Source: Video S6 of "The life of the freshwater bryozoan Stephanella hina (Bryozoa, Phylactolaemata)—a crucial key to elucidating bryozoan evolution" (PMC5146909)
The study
The authors collected colonies of this little-known freshwater bryozoan from wood in ponds in Japan and filmed live animals to document their colony form, anatomy and behaviour. Each zooid is a slender, transparent tube with a body wall (endocyst), surrounded by a jelly-like, sticky outer layer (ectocyst) to which particles adhere.

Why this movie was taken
Transparency lets internal structures be seen without staining. It shows the proximal (basal) area of one zooid, called solitary in the caption, although another tube-like object is visible at the right in the frames. The body cavity (coelom) can contain free cells called coelomocytes. The retractor muscle, on the left according to the caption, runs from the basal side to the base of the tentacle crown and parts of the gut; the blind proximal end of the gut is the caecum. Single view in natural colour through a stereomicroscope; no fluorescent marker or genetic change. No clock or scale bar is visible in the frames supplied; timing and scale are not stated.

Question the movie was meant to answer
What can be seen inside the proximal part of a living zooid, and how do the contents of the body cavity and the muscle behave over time?

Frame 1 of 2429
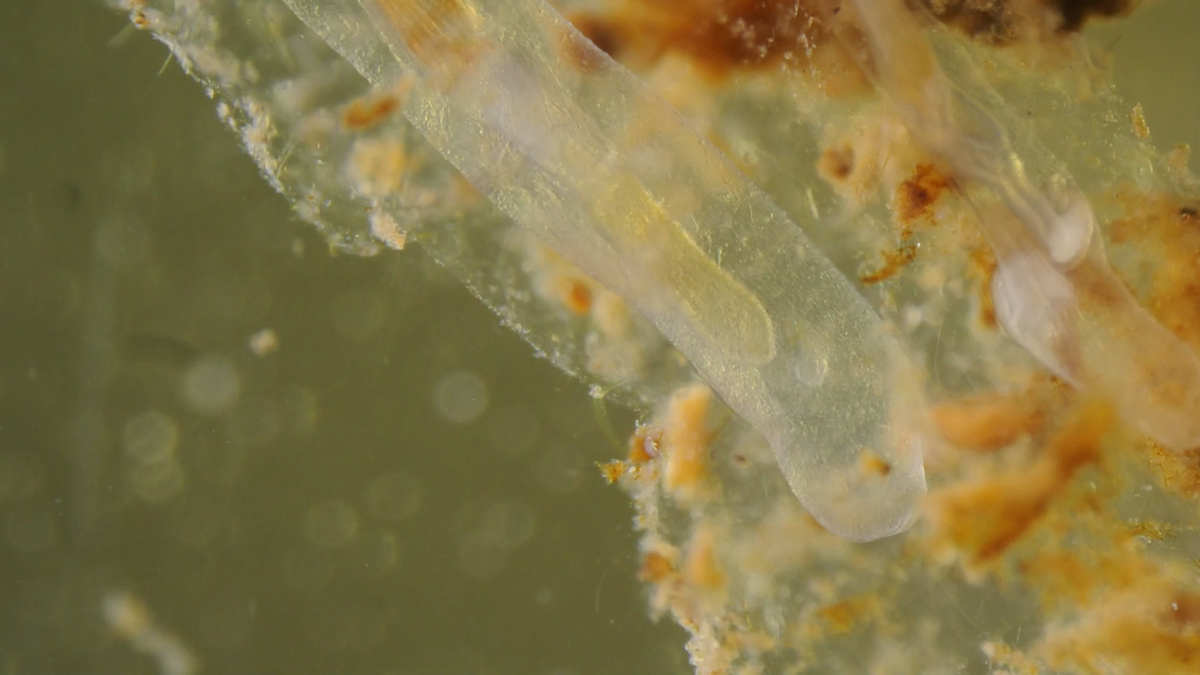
The proximal end of a living zooid works as a fluid-filled hydrostatic chamber. A thin, transparent endocyst closes it off as a rounded blind end and encloses the coelom, while the sticky ectocyst outside has gathered a thick crust of particles. The yellowish caecum ends in a smooth, blind tip well short of the base, leaving a roomy, clear coelom beyond it. Distal to it comes a pale stretch of gut and then, inside the tube at the edge of the view, a reddish-brown mass. The epistome and start of the gut in this species have that colour (PMC7654017), so this is almost certainly the base of the tentacle crown drawn deep into the tube, and the polypide is retracted. The pale tissue along the left of the gut probably includes the retractor, which in this species runs from one origin on the body wall to the crown base, foregut and caecum (PMC7654017); its fibres are not distinct here.

In bryozoans generally, body-wall compression raises coelomic pressure to push the crown out, and the retractors pull crown and gut back (PMC7317743). Cilia on the coelomic lining typically stir the fluid and carry free coelomocytes. The movie can test whether cells circulate here, and whether muscle, wall and gut move together.

For now the zooid looks intact, with its wall smooth and distended. A small round body lies just beyond the caecum; it could be a cell cluster, but only movement confined within the wall would support that. The neighbouring tube holds whitish bodies I cannot identify.

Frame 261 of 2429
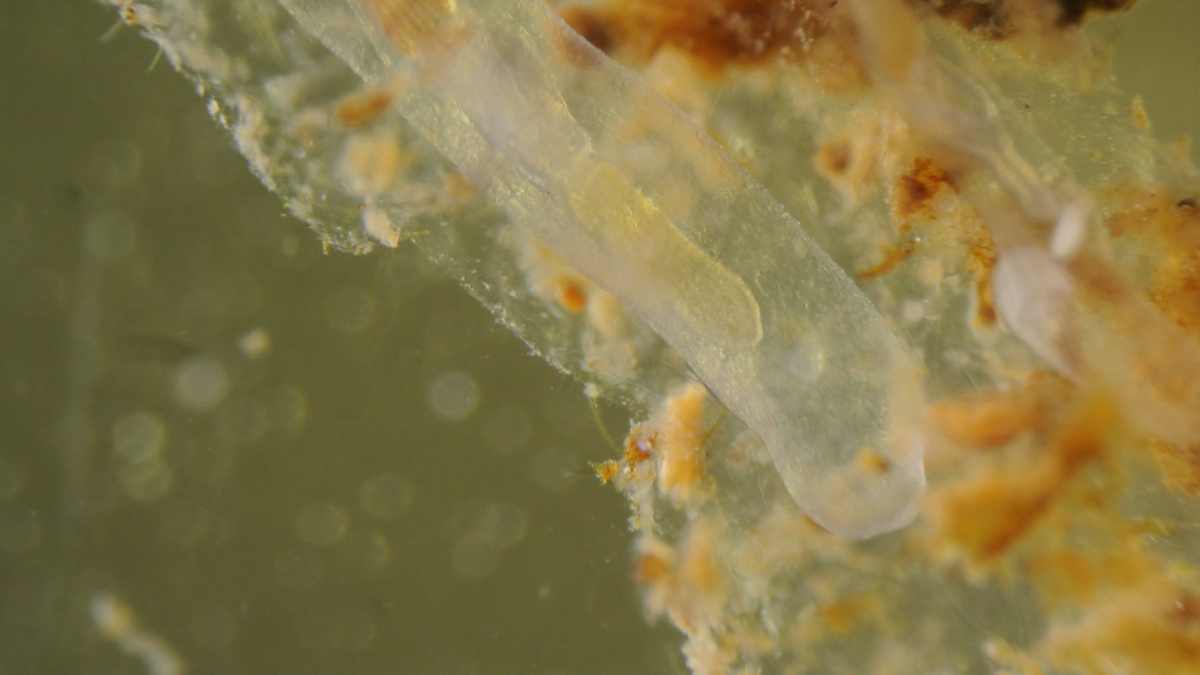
The retracted zooid rests, then begins to let its polypide out without any visible stimulus. Until about frame 206 the caecum tip holds still; after that it creeps away from the base, by roughly a tenth of the zooid's width by the end. The field shifts and refocuses meanwhile, but relative to the ectocyst particles, the round body and the particle near the base, all of which stay fixed, the caecum really moves. The slowness and outward direction fit easing of the retractor under coelomic pressure, not a pull. The reddish crown base remains at the edge of the view and shifts outward too.

Fine bright specks in the coelom beside the caecum drift mostly toward the base while the gut is still at rest, so the fluid is already being stirred and the specks are probably coelomocytes. The small round body does not drift. That makes it unlikely to be a free coelomocyte; it may be a particle on the ectocyst or something attached to the wall.

In the neighbouring tube the smaller whitish body goes from rounded to a narrow oval while the larger one beside it stays put. The narrowing began before the focus shift, so the body probably turned, perhaps moved by coelomic flow, though a shape change is possible.

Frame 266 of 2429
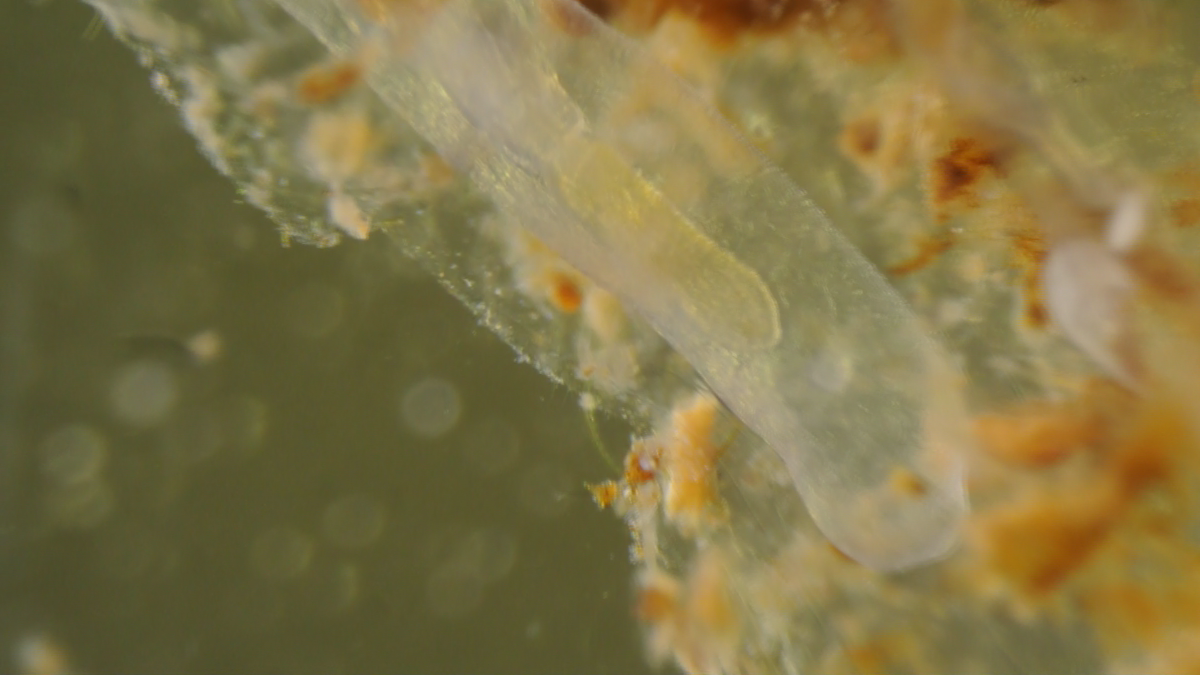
The polypide keeps creeping outward: over these few frames the caecum tip moves distally by about two hundredths of the zooid's width. Magnification rises sharply and accounts for most of the longer-looking gap beyond the caecum, because blind end, round body and ectocyst particles spread apart in proportion. Measured against them, however, the caecum has slid a little farther from the base, continuing the drift already under way. No fast pull by the retractor is visible, and the endocyst keeps its rounded end.

The round body keeps its place relative to the particle near the base while the caecum tip leaves it behind. That fits something attached or lying outside the wall, although the interval is brief. In the neighbouring tube, the smaller whitish body stays narrow, so its earlier turn or shape change has not reversed. The interval is too short, and the magnification changes too fast, to follow flow in the main zooid.

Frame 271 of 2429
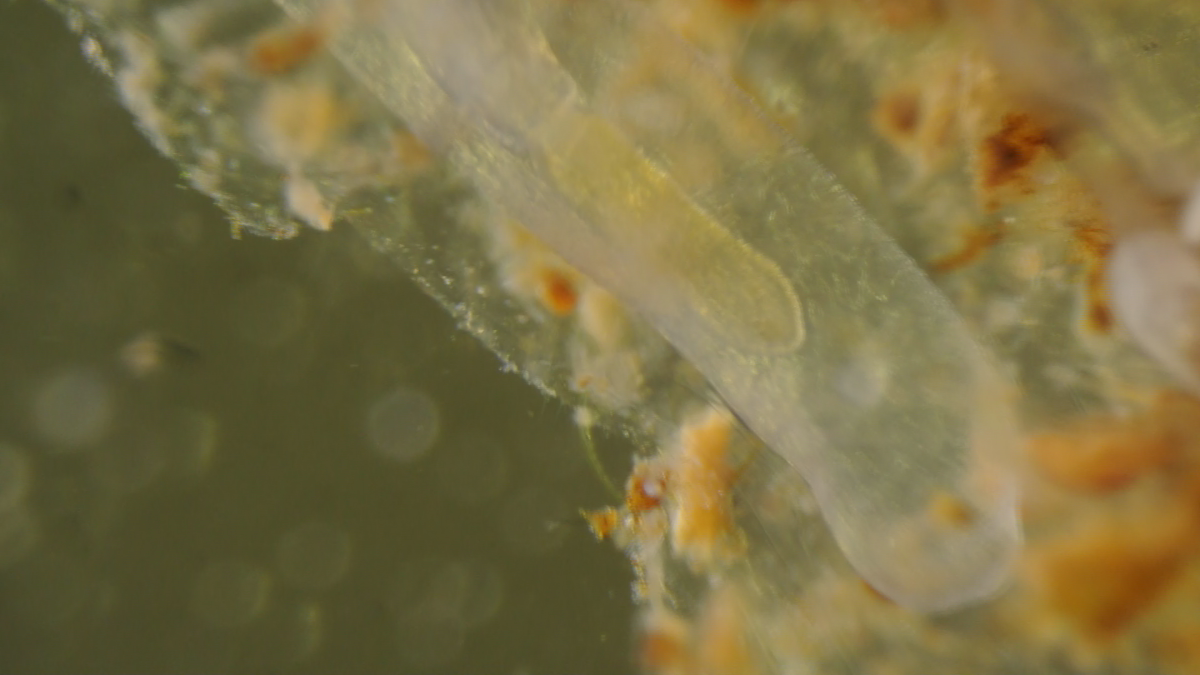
The polypide continues its slow outward creep at the same small pace, with no retractor pull. Magnification is still rising, which spreads caecum tip, blind end and ectocyst particles apart together, but the caecum again gains slightly on the fixed particles. The endocyst keeps its smooth, rounded end, so whatever pressure drives the creep does not visibly deform the blind end.

The larger view shows the caecum as a pale rim around a yellower interior, probably the gut wall enclosing digesting food, though no peristaltic constriction passes along it. The blurred round body holds its place relative to the base while the caecum leaves it, so it gives no evidence of coelomic flow. Fine specks are scattered over the coelomic region, but over so few frames I cannot tell free coelomocytes from grains on the wall. The neighbour's smaller whitish body is leaving the view, so its behaviour can no longer be judged.

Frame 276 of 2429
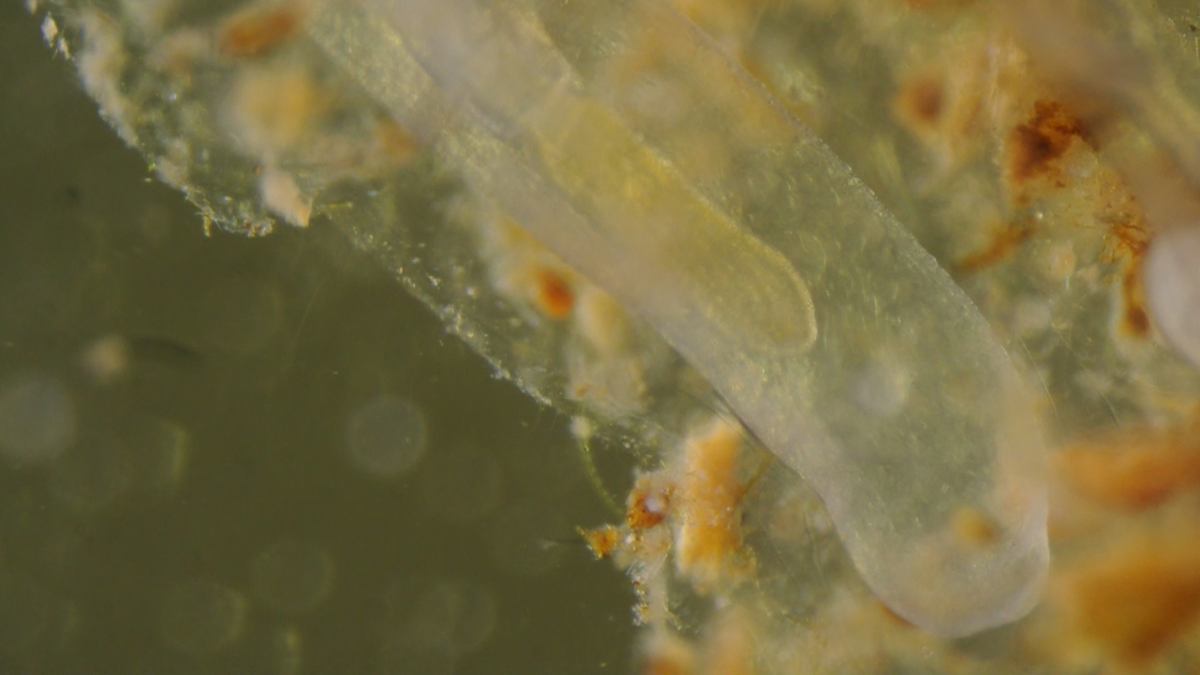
The polypide still creeps outward by the same small step, its caecum gaining distally on the round body and the ectocyst particles as magnification finishes rising. Neither a retractor pull nor an obvious body-wall squeeze is visible, and the endocyst keeps its smooth, full curve. The slow start suggests that the retractor is only beginning to give.

Sharper focus on the endocyst's edge brings out many fine specks between caecum and base, some drawn into short streaks, often lying roughly lengthwise. Coelomocytes moving with the fluid would leave such streaks, although elongated elements of the body wall, such as muscle fibres or epithelial cells, could add to them. The larger round body stays blurred and moves no more than its uncertain outline allows.

Beside the wall, thin threads come into focus in or near the ectocyst. They are probably filaments, such as algae, caught in the sticky jelly, and their appearance reflects focus rather than growth.

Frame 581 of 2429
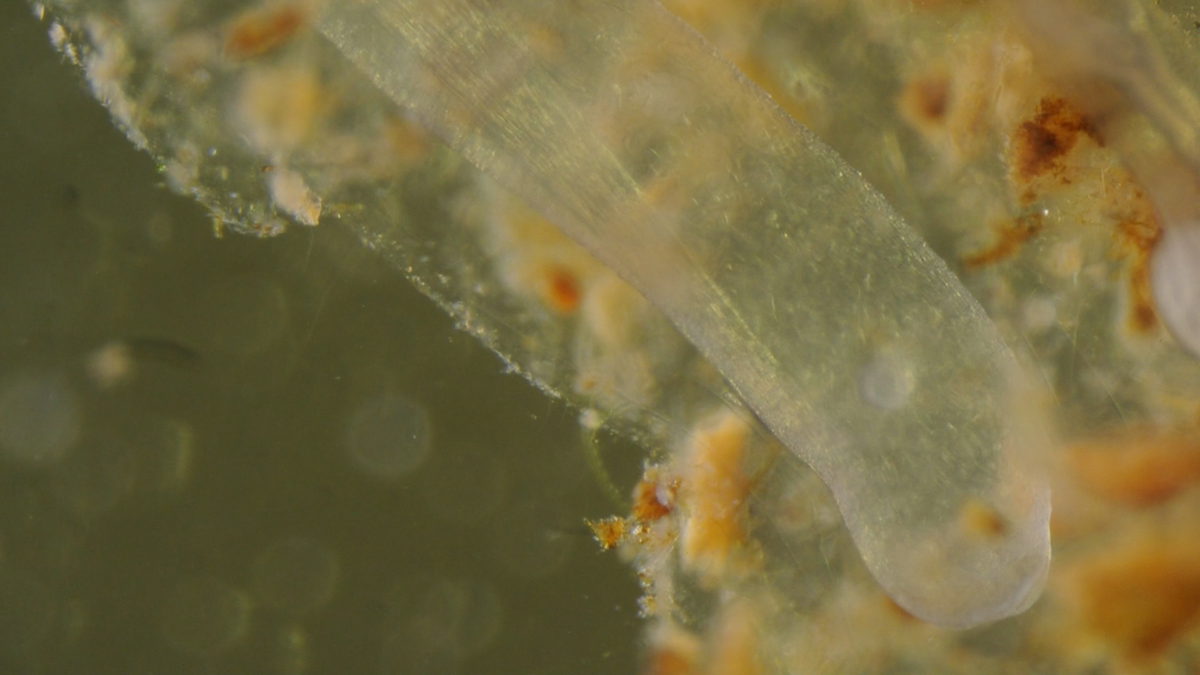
The polypide is now clearly protruding: the caecum speeds up from its slow creep, then slides away from the base at a fairly steady pace, its rounded tip intact, until it leaves the view. The reddish crown base has already gone ahead of it. Blind end and ectocyst particles barely move. In bryozoans body-wall compression pressurises the coelom to drive this (PMC7317743), and this species has both circular and longitudinal wall muscle (PMC7654017). The tube does narrow here, by about 5% at mid-length, mainly on the retractor side. A squeeze by circular muscle fits, but the wall may also simply follow the departing gut and fluid.

As the gut departs, parallel fibres emerge along the left wall, continuing basally past the caecum's former position. They are almost certainly the retractor. They look straight and are probably relaxed and being drawn out by the moving polypide, though better focus and the gut's absence also expose them.

Specks in the coelom drift, on the whole, toward the base, opposite to the gut, as coelomocytes carried by moving fluid would. The larger round body stays put despite the gut's movement, favouring something attached or outside the wall.

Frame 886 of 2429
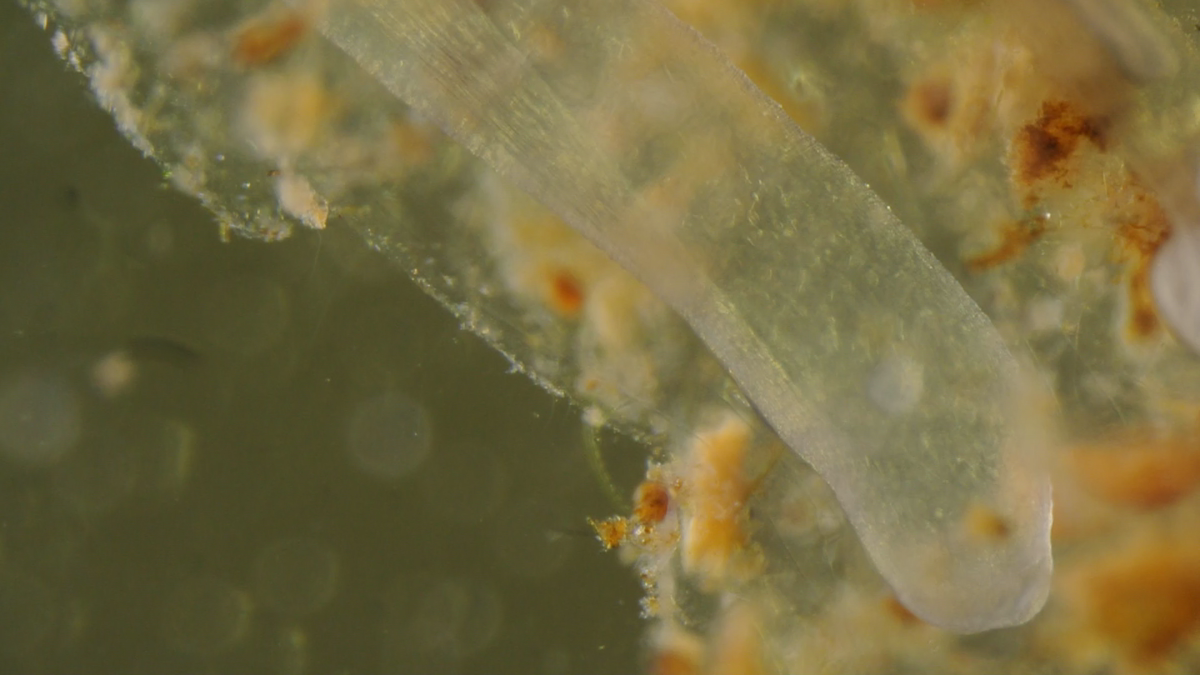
The polypide stays outward: the caecum does not return to the basal coelom, so the zooid is probably holding its protrusion, although the crown is beyond the view. The retractor fibres run along the left wall without an obvious thickening or pull, which fits a muscle that is not contracting strongly. The endocyst keeps narrowing slowly at mid-length, by another 4% or so, although the caecum has already left. Gut departure alone therefore does not explain it; steady tone in the circular wall muscle, or further extension out of view, could.

Specks in the cleared coelom drift mostly toward the base, while wall and ectocyst particles scarcely move and the gut is not in view. This points to coelomocytes carried in a standing circulation, possibly driven by cilia, as circulating coelomocytes are known from other zooids of this species. The return stream is not resolved in this focal plane. The large round body again moves only with the wall.

In the neighbouring tube, pale tissue beside the large whitish body shifts late in the interval, exposing a clearer area. That suggests internal movement or bending of the tube.

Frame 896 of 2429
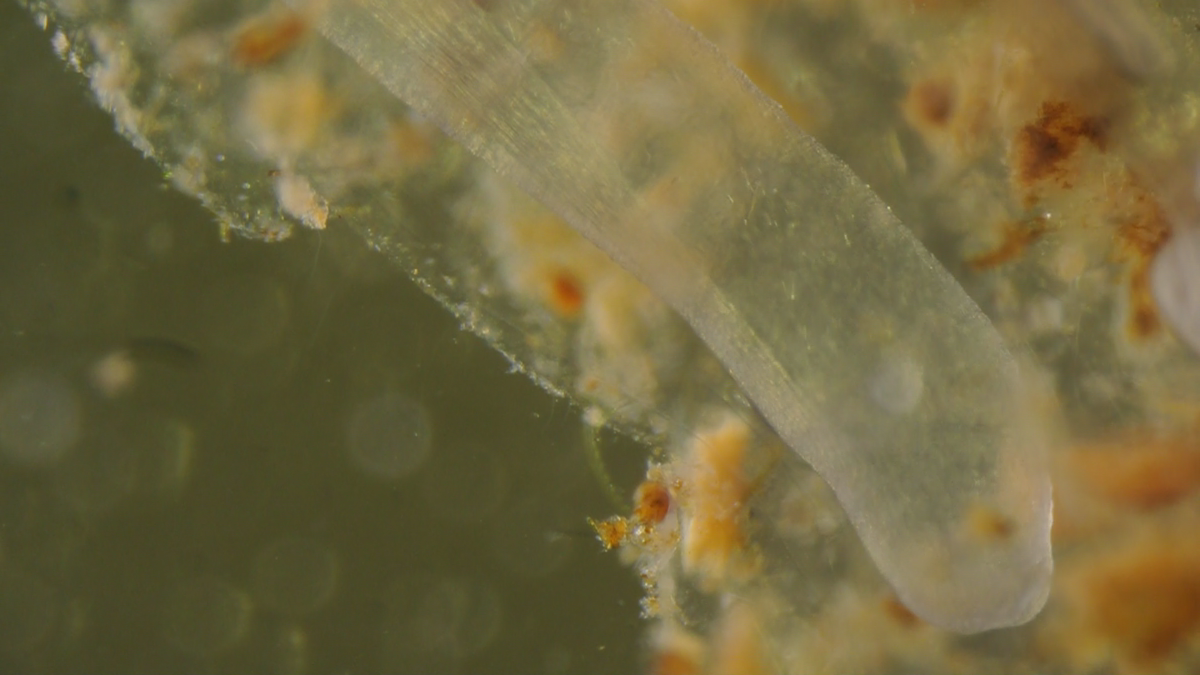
The coelomic contents keep rearranging while the zooid's wall, retractor and polypide are at rest, as expected if free cells are suspended in moving fluid. Within these few frames the many fine specks in the basal half become fainter and less distinct, and a few brighter points and short streaks stand out farther up the coelom, away from the base. The endocyst edge and ectocyst particles stay in place and about equally sharp, so neither zooid movement nor an obvious refocus explains the change. The specks are probably coelomocytes drifting through the focal plane, perhaps stirred by cilia, but video smoothing could also erase such fine detail, and so short an interval adds nothing to the basalward drift seen before.

The retractor fibres stay straight along the left wall without visible thickening, the caecum does not return, and the blind end keeps its rounded shape. The polypide is therefore probably still held outward, with no sign of a pull. The large round body again stays put.

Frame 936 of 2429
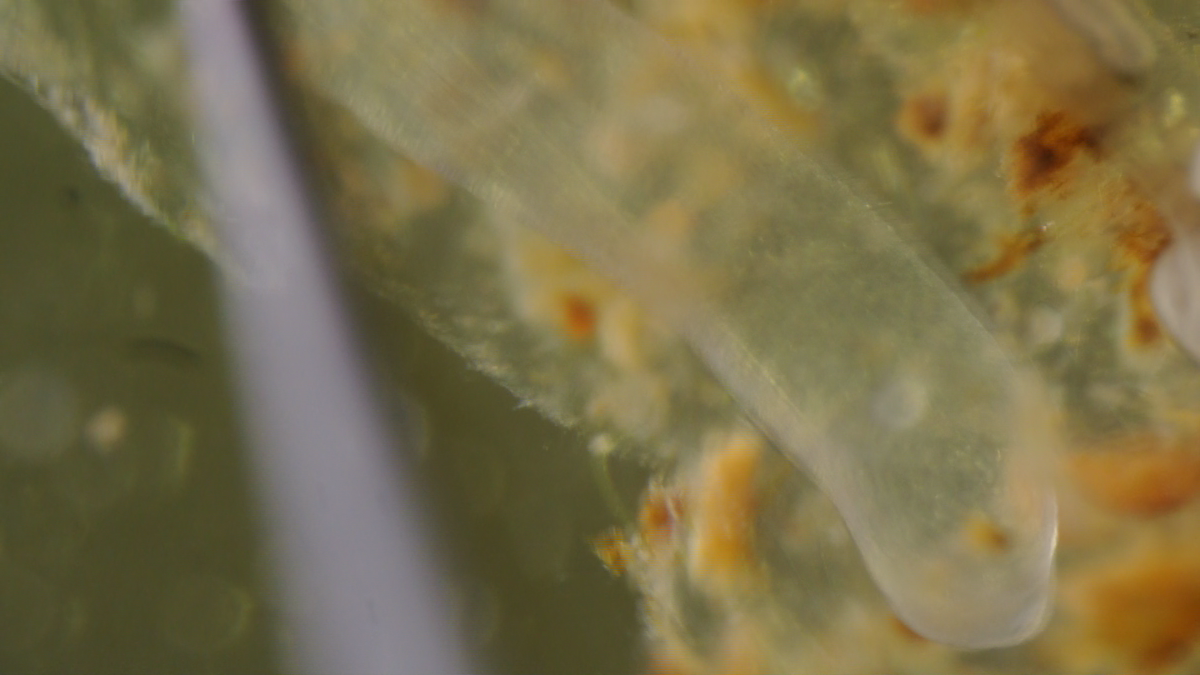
The zooid now meets a mechanical disturbance from outside: a smooth, tapering shaft, almost certainly a needle or forceps arm, sweeps in from the open water and reaches the ectocyst. Until it arrives, the blind end and retractor hold as before, with specks scattered in the coelom. By the last moment the outer ectocyst margin has shifted and lost its small bulge, while particles on the far side of the zooid hardly move. The jelly is therefore deforming and probably absorbing some of the force, as a soft, sticky coat should.

The base of the endocyst shifts only slightly and stays rounded, so coelomic pressure has not obviously changed. In other phylactolaemates, touch can trigger fast withdrawal by the retractors, and the experimenter may be trying to provoke this. I see no returning caecum or thickened muscle yet, but the retractor region blurs at contact, so an early contraction there could be missed.

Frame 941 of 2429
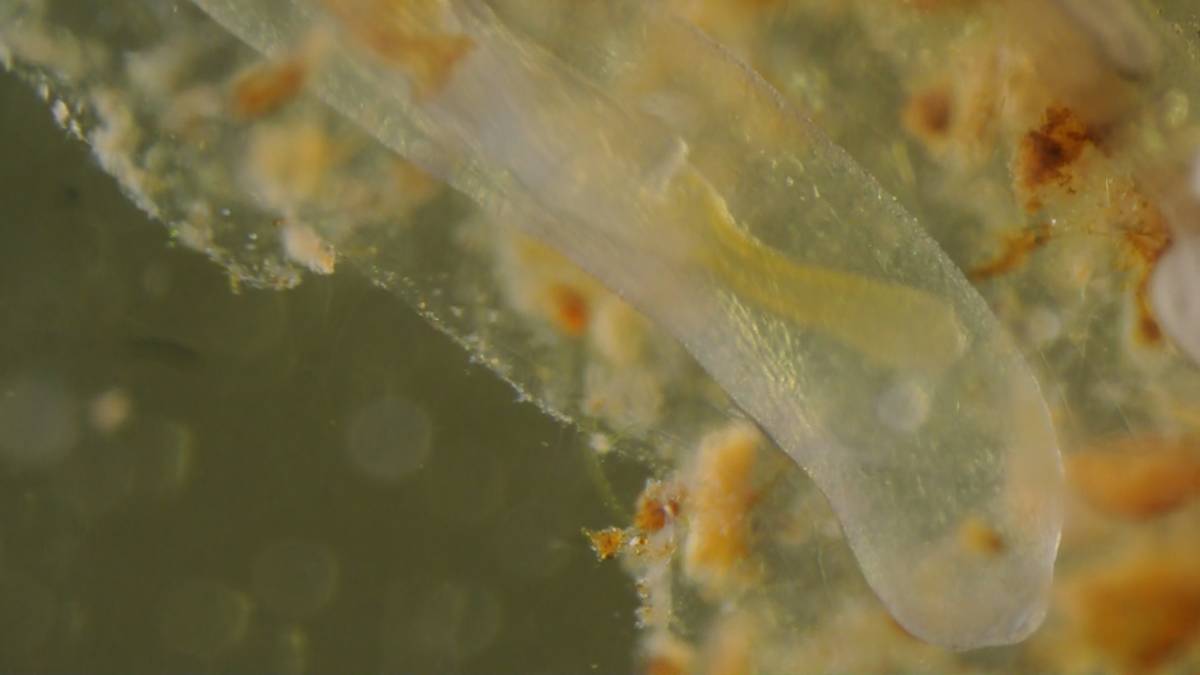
The zooid has pulled its polypide back in: the yellow caecum, absent from the basal coelom since its outward slide, now lies there again, its blind tip near the wall opposite the retractor. The reddish base of the tentacle crown has come back with it and lies inside the tube at the distal edge of the view, so the whole polypide is withdrawn. This follows directly on the needle's contact, and the needle is already gone, so the touch probably triggered a defensive withdrawal. The return takes no more than five frames, far faster than the earlier protrusion, unless the footage was cut here. Such speed comes from the retractor, whose fibres in this species are all smooth muscle (PMC7654017), whereas slow protrusion relies on coelomic pressure.

A broad pale band with glinting streaks now fills the retractor side, probably shortened, bunched fibres, though sharper focus also helps. The gut lies curved, as if slack. The tube has suddenly widened by about a tenth, on both sides of the gut, as expected when crown, gut and displaced fluid return to the basal coelom. The endocyst's blind end barely moves, so it probably serves as the anchor.

The round body stays put even with the caecum beside it, again favouring attachment or a position outside the wall.

